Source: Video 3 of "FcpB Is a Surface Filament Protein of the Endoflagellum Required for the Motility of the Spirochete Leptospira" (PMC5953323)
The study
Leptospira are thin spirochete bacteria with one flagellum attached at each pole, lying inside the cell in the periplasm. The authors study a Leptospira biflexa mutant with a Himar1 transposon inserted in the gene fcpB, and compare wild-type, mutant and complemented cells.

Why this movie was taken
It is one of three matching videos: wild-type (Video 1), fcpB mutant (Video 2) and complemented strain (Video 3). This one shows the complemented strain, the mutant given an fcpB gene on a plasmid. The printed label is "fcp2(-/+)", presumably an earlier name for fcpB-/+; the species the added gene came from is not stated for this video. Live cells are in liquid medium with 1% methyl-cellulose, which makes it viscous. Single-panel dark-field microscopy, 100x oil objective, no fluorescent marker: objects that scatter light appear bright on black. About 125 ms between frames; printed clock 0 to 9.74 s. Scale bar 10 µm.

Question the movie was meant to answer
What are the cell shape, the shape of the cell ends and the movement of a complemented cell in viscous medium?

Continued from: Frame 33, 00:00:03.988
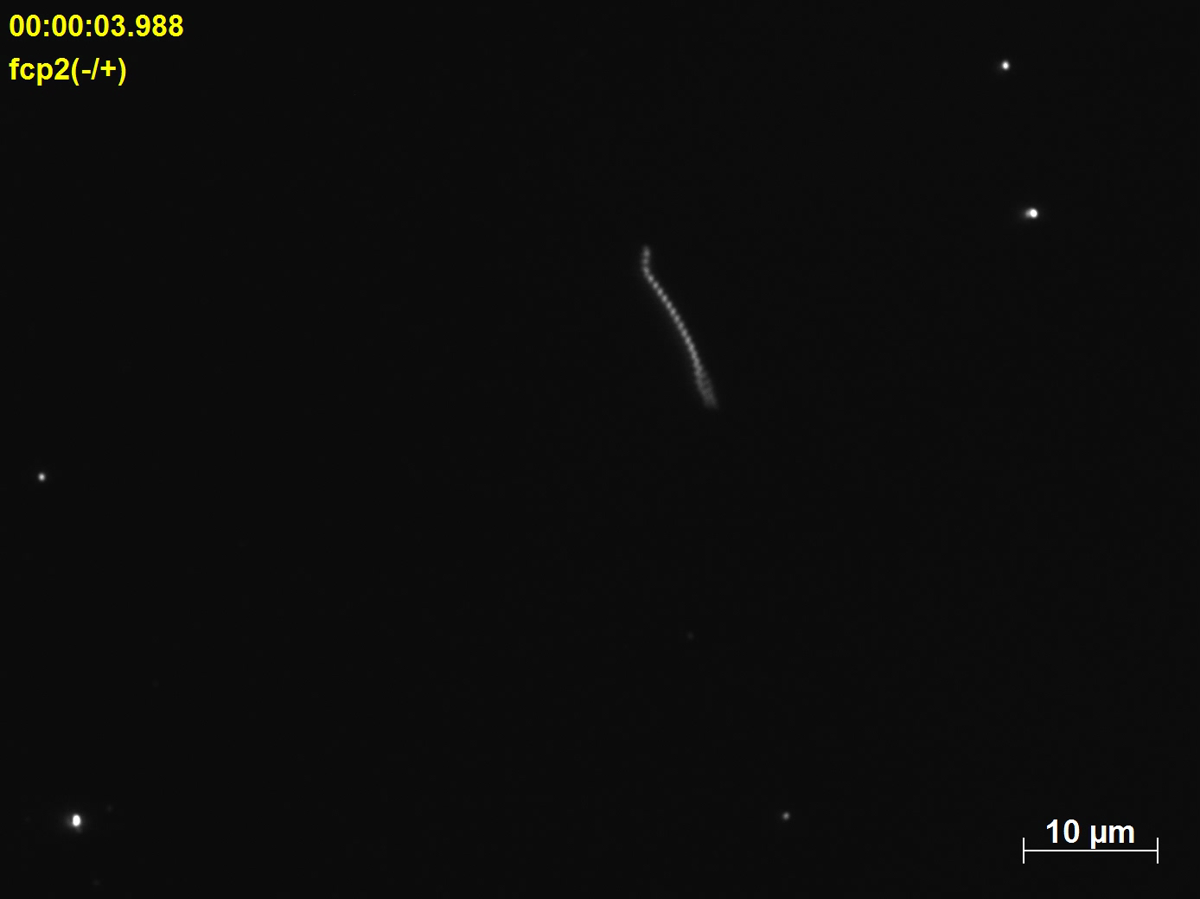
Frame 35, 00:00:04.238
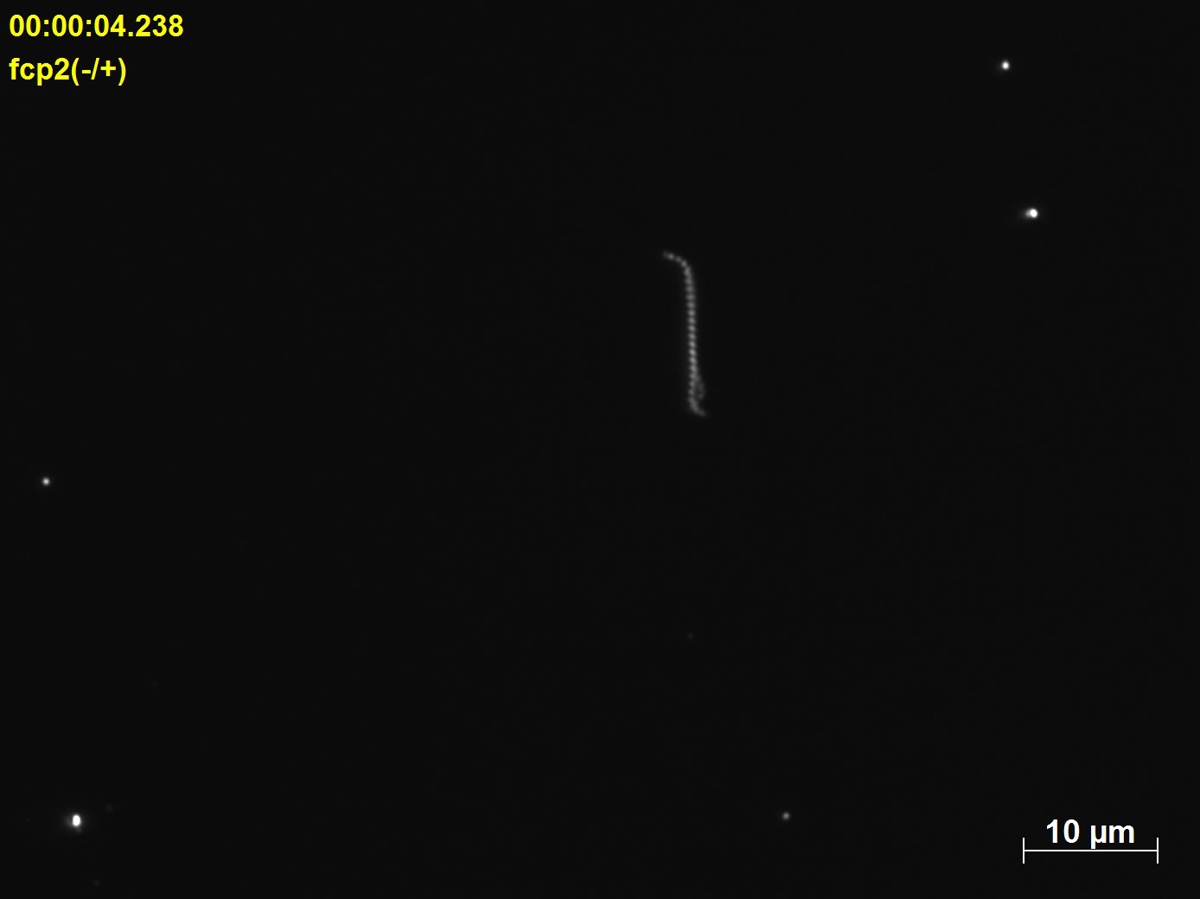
The cell extends its new run for about one frame and then stalls, probably because the leading motor stops contributing a clear spiral thrust. It advances about 0.9 µm toward the splayed end by 4.11 s, roughly 7 µm/s. By 4.24 s the body's midpoint has shifted back by only about 0.3 µm, much of which could come from the front end shortening as it bends rather than from travel.

The trailing hook lies on one side of the body at 3.99 s, blurs and looks forked at 4.11 s, and projects sharply on the opposite side at 4.24 s, as expected if it gyrates. The leading end changes from a broad spiral to a bent tip with a faint loop beside the last coils. This could be a spiral-to-hook transition after a motor reversal, or a gyrating end recorded in two positions. The body also swings by about 25° and straightens, probably through sideways drag on its ends, while its coils persist.

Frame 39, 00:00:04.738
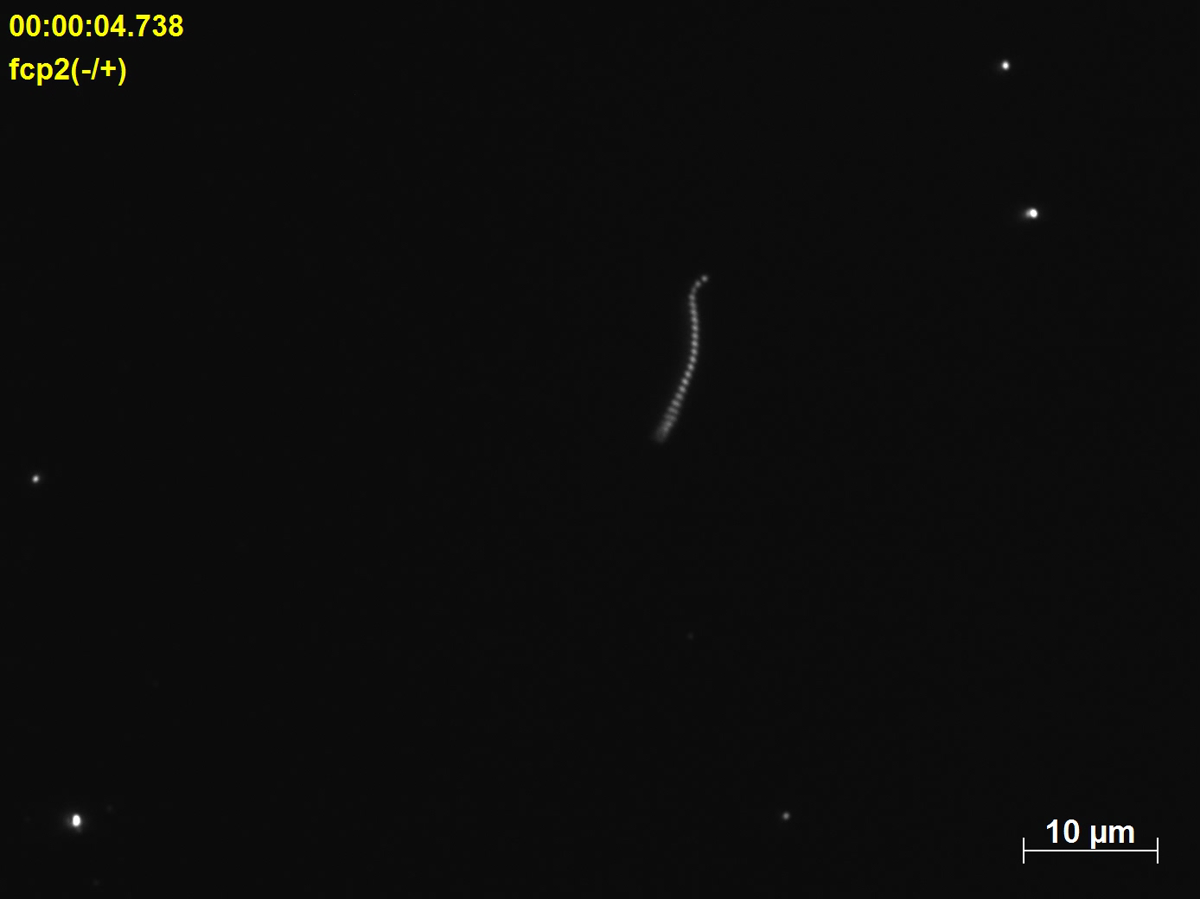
The cell resumes its run in the same direction, so the leading motor has probably returned to the rotation sense that makes a spiral end. That end is splayed and striated again by 4.36 s and stays so, while the rear remains hooked. This rapid return means the bent tip at 4.24 s was at most a brief reversal, or a gyrating end caught in two positions.

Travel builds up after the shape returns. The cell barely moves by 4.36 s, advances about 0.4 µm by 4.49 s and 0.9 µm by 4.61 s (roughly 7 µm/s), then slows to about 0.4 µm in the last step. A spiral–hook form therefore does not fix the speed, perhaps because motor rate or slip in the viscous medium varies. The loose particle drifts mostly across the cell's path, so the advance is propulsion.

The rear hook shortens in projection at 4.49 s and then appears on the opposite side, as expected from gyration out of the image plane, while the body bows and turns by about 15°, keeping its coils.

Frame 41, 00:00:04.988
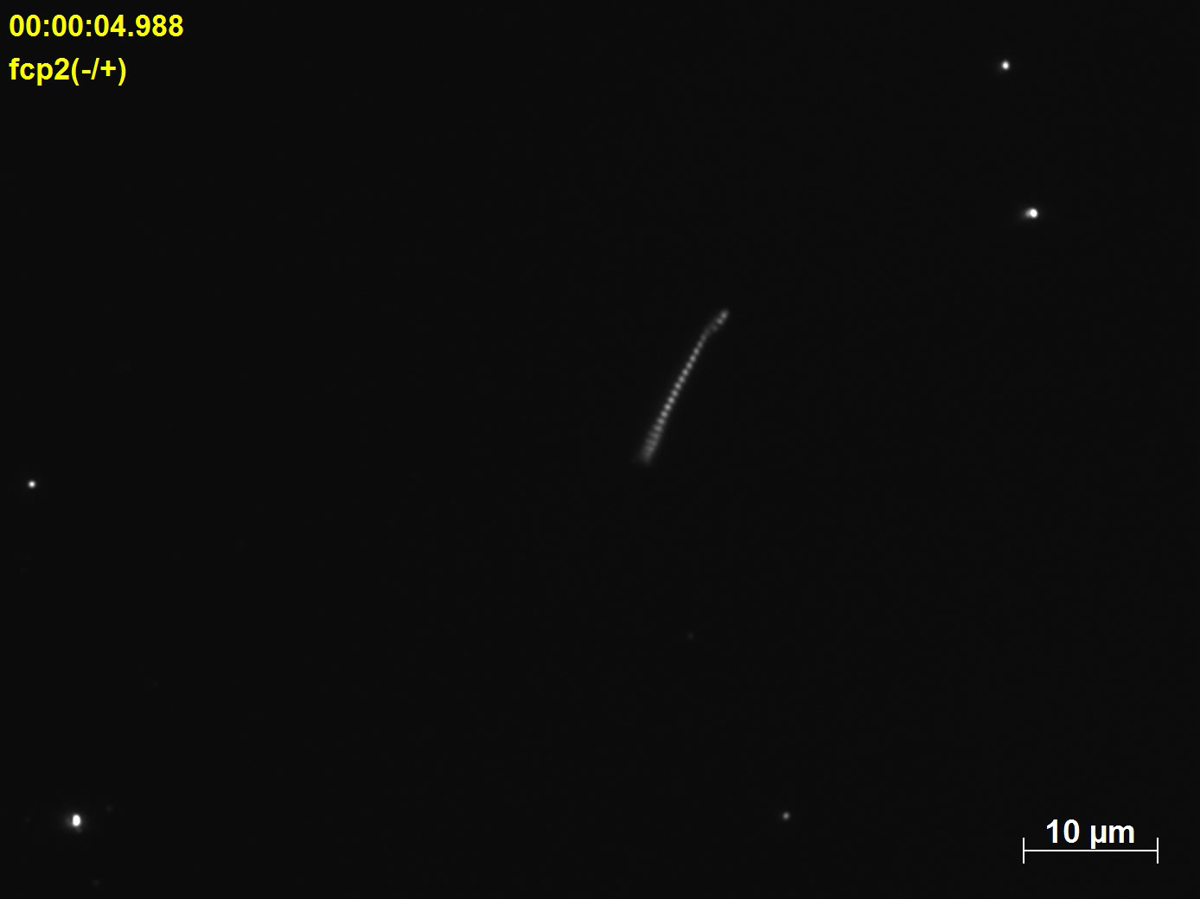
The cell sustains and quickens its run with the same end leading, so its two polar motors are probably still holding opposed roles. The front stays a broad, striated spiral throughout, while the body advances about 2 µm in 0.25 s, roughly 8 µm/s, against about 3 µm/s in the previous step. The distant free particle moves about 0.5 µm in a similar direction, but its steps so far have had no steady direction, so they do not indicate a flow carrying the cell.

The rear hook is crisp and points to one side at 4.74 s, is smeared and curled to the opposite side at 4.86 s, and is back on the first side at 4.99 s, blurred and doubled near its base. This fits a trailing hook that gyrates during each exposure, perhaps faster than before, which could accompany the higher speed; defocus could also blur it. The S-shaped bow straightens as the run continues, probably as forces on the flexible body rebalance, and the coils persist.

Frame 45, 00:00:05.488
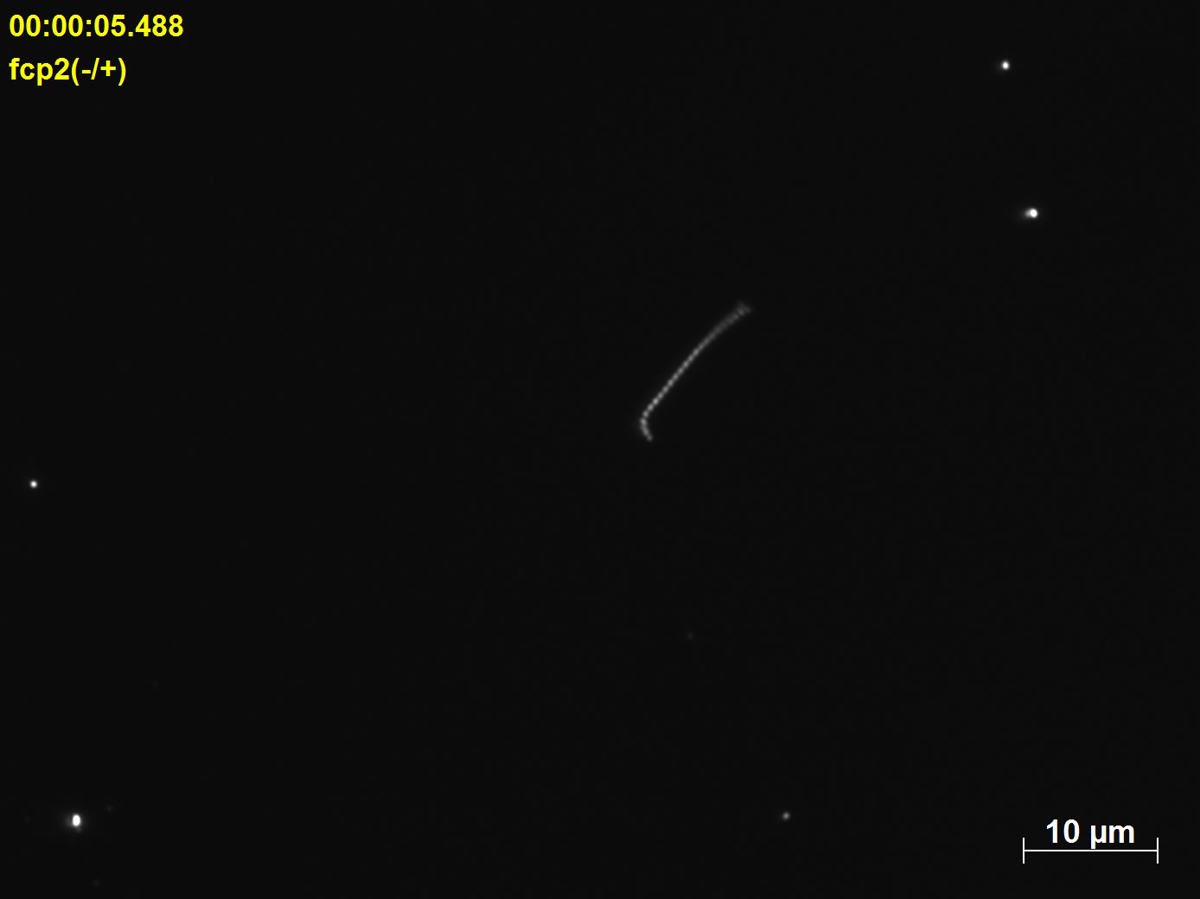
The cell ends its run, pauses and reverses, probably because both polar motors switch rotation sense. It gains about 1 µm toward the old spiral end by 5.11 s, then moves only about 0.1 µm by 5.24 s, although that end is still broad and striated and the rear still hooked. As in the earlier slow start, a spiral–hook form does not guarantee travel; the motors may slow before switching, or the body may slip.

By 5.36 s the old hook has drawn out into a faint striated end, the old spiral has narrowed and bent, and the cell has backed up about 1.3 µm. By 5.49 s the swap is complete, with a crisp hook trailing and a splayed spiral leading, after a further 1.3 µm, roughly 10 µm/s. The distant free particle shows only about 0.1 µm net movement, so this is propulsion. Both ends change within the same frame interval, so their order cannot be resolved. The axis swings by about 15° while the coils persist.

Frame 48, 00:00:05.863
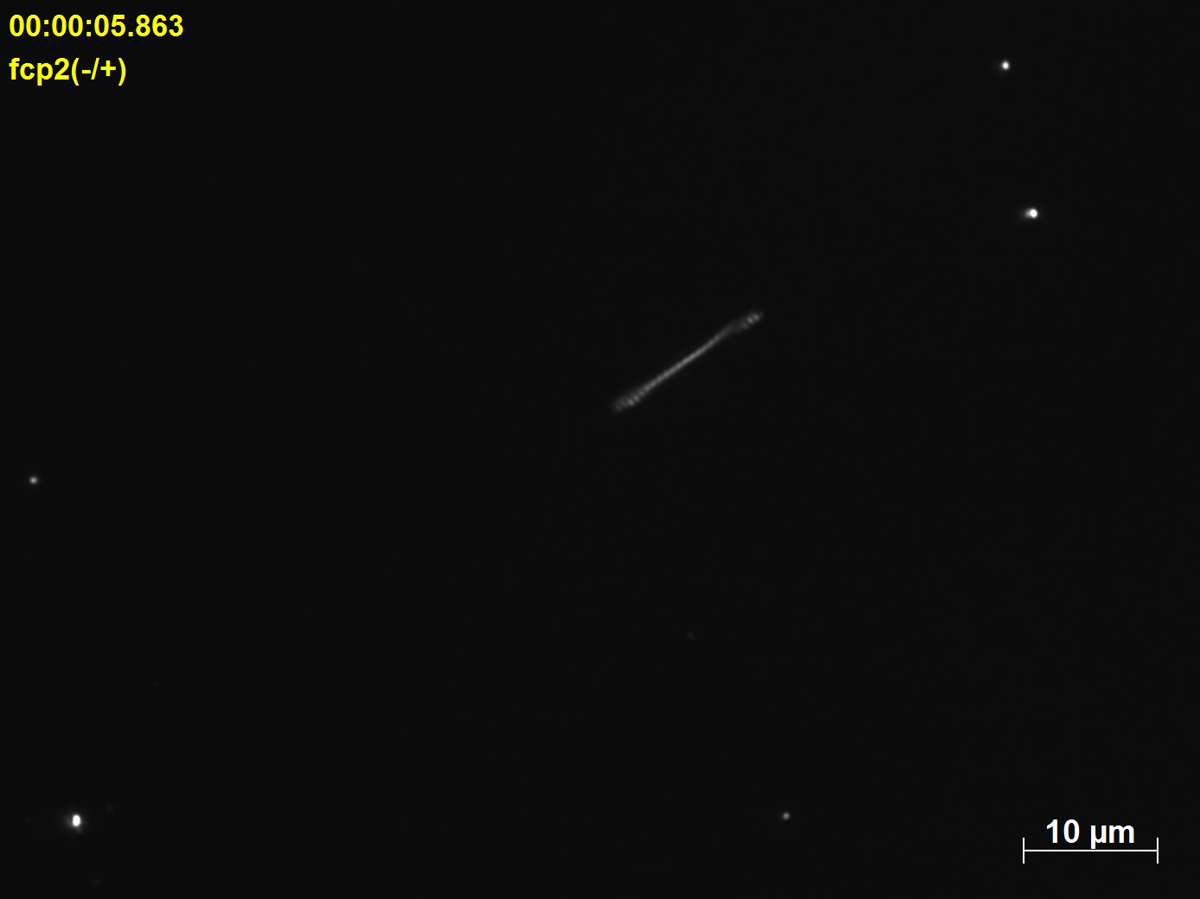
The cell's run lasts about one more frame and then breaks up into paired end shapes, probably because its two polar motors stop holding opposed roles. By 5.61 s it has advanced about 1 µm behind its spiral end, roughly 8–9 µm/s, with the hook still trailing. By 5.74 s the leading tip is bent and forked, as if a hook were caught in two positions, while the rear has shrunk to a bright spot, probably the hook pointing along the line of sight. Travel stops.

By 5.86 s both ends are splayed and striated and the midpoint has slid back roughly 0.9 µm. The matched ends may be a true spiral–spiral state, but in other work that form turns without net travel (PMC8837006), so a rear hook smeared by gyration, or a very recent switch, fits the backward step better. The axis turns about 15° and straightens. The coils persist but become much less distinct, from faster body rotation or because the cell tilts or rises out of focus.

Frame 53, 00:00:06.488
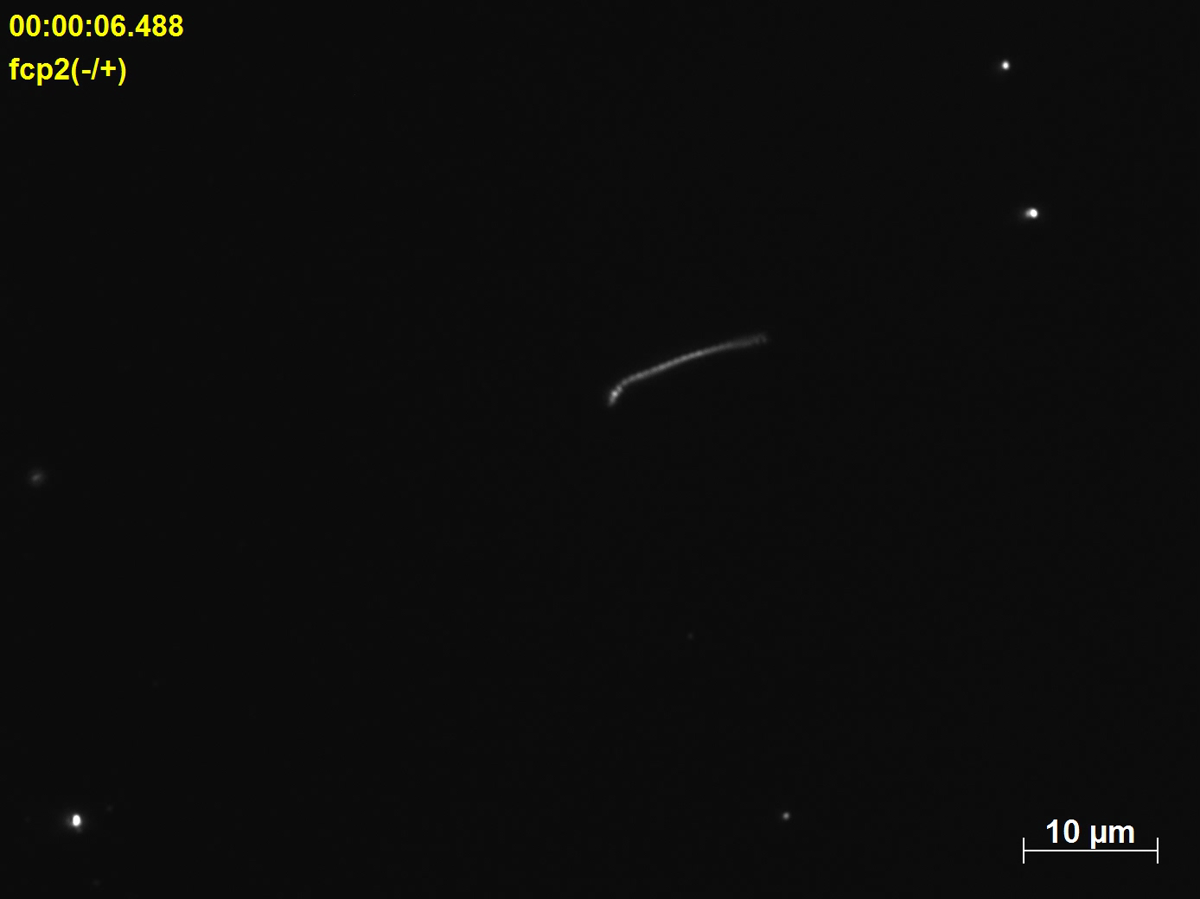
The cell makes a short push, passes through a hook–hook state, then sets up travel in the opposite direction, probably as its two polar motors change rotation sense one after the other. By 5.99 s one end is still splayed and striated while the other has become a hook, and the cell moves about 1.3 µm toward the splayed end, roughly 11 µm/s. The spiral–spiral form at 5.86 s was therefore at most brief, or a smeared hook.

The splayed end then collapses to a bright bent tip. From 6.11 to 6.36 s both ends are hooked and the cell stands almost still, shifting only about 0.1 µm per frame, as expected if the thrusts of the two ends cancel. The ends keep turning meanwhile: both hooks lie on one side at 6.24 s, but by 6.36 s only one has changed side, which fits independent rotation. By 6.49 s the end that was hooked at 5.99 s is faintly splayed, and the cell has moved about 0.9 µm toward it, leaving little net displacement. The axis tilts by about 15° and bows, with its coils poorly resolved.

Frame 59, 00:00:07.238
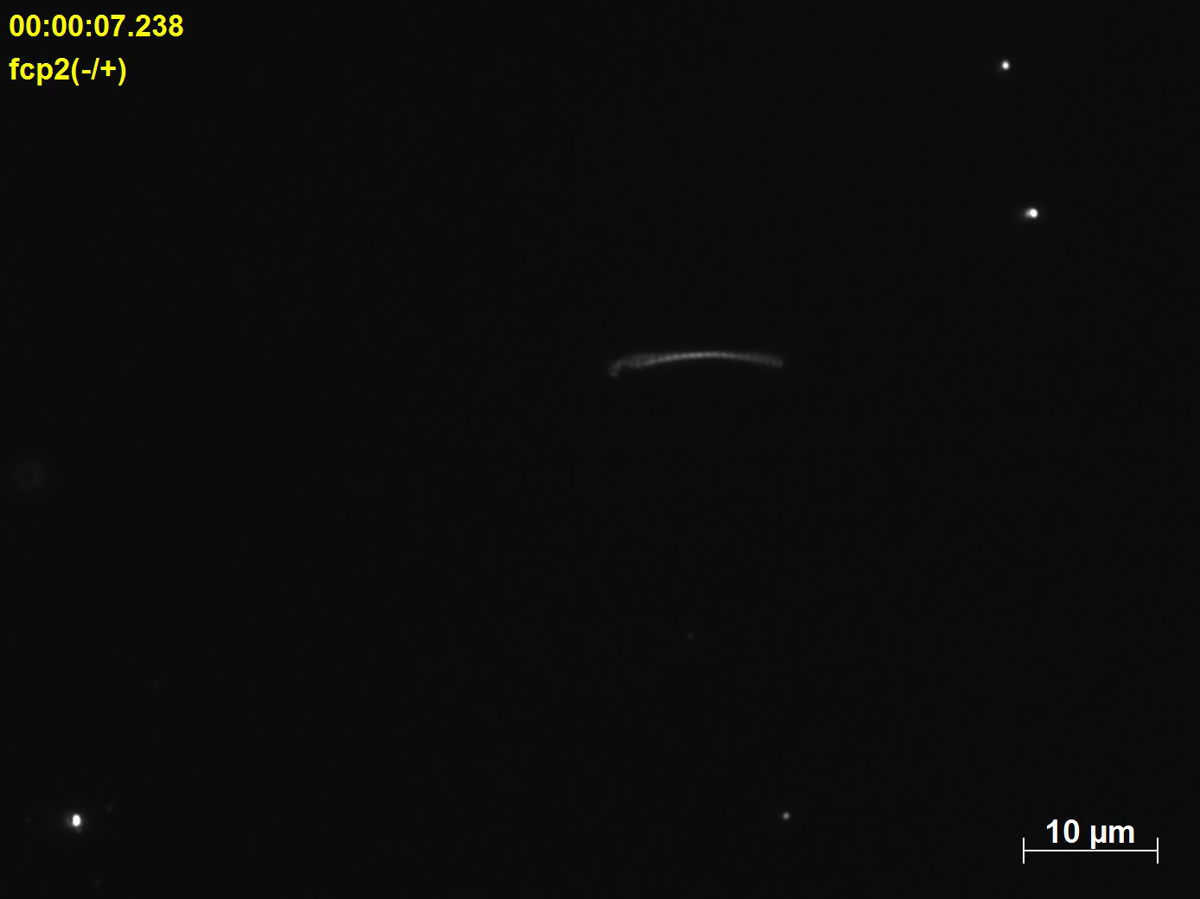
The cell reverses twice within three-quarters of a second, probably because its polar motors keep changing rotation sense before either combination gives a long run. At 6.61 s the faintly splayed end has become a hook and travel stalls with both ends bent. By 6.74 s that hook lies on the opposite side of the body, as expected from gyration. By 6.86 s the other end opens into a striated spiral and the cell moves about 1.1 µm toward it, then a further 0.7 µm as that end bends again.

By 7.11 s both ends are drawn out and splayed, yet the cell has already backed up about 1.6 µm, roughly 13 µm/s. By 7.24 s the rear has a small, blurred hook behind a leading spiral, after another 1 µm. The free particle is far from the cell and now badly out of focus, so it cannot test for flow here, but steps this large that reverse along with the end shapes point to active propulsion. The axis turns by about 15–20° and bows, and its coils remain faint.

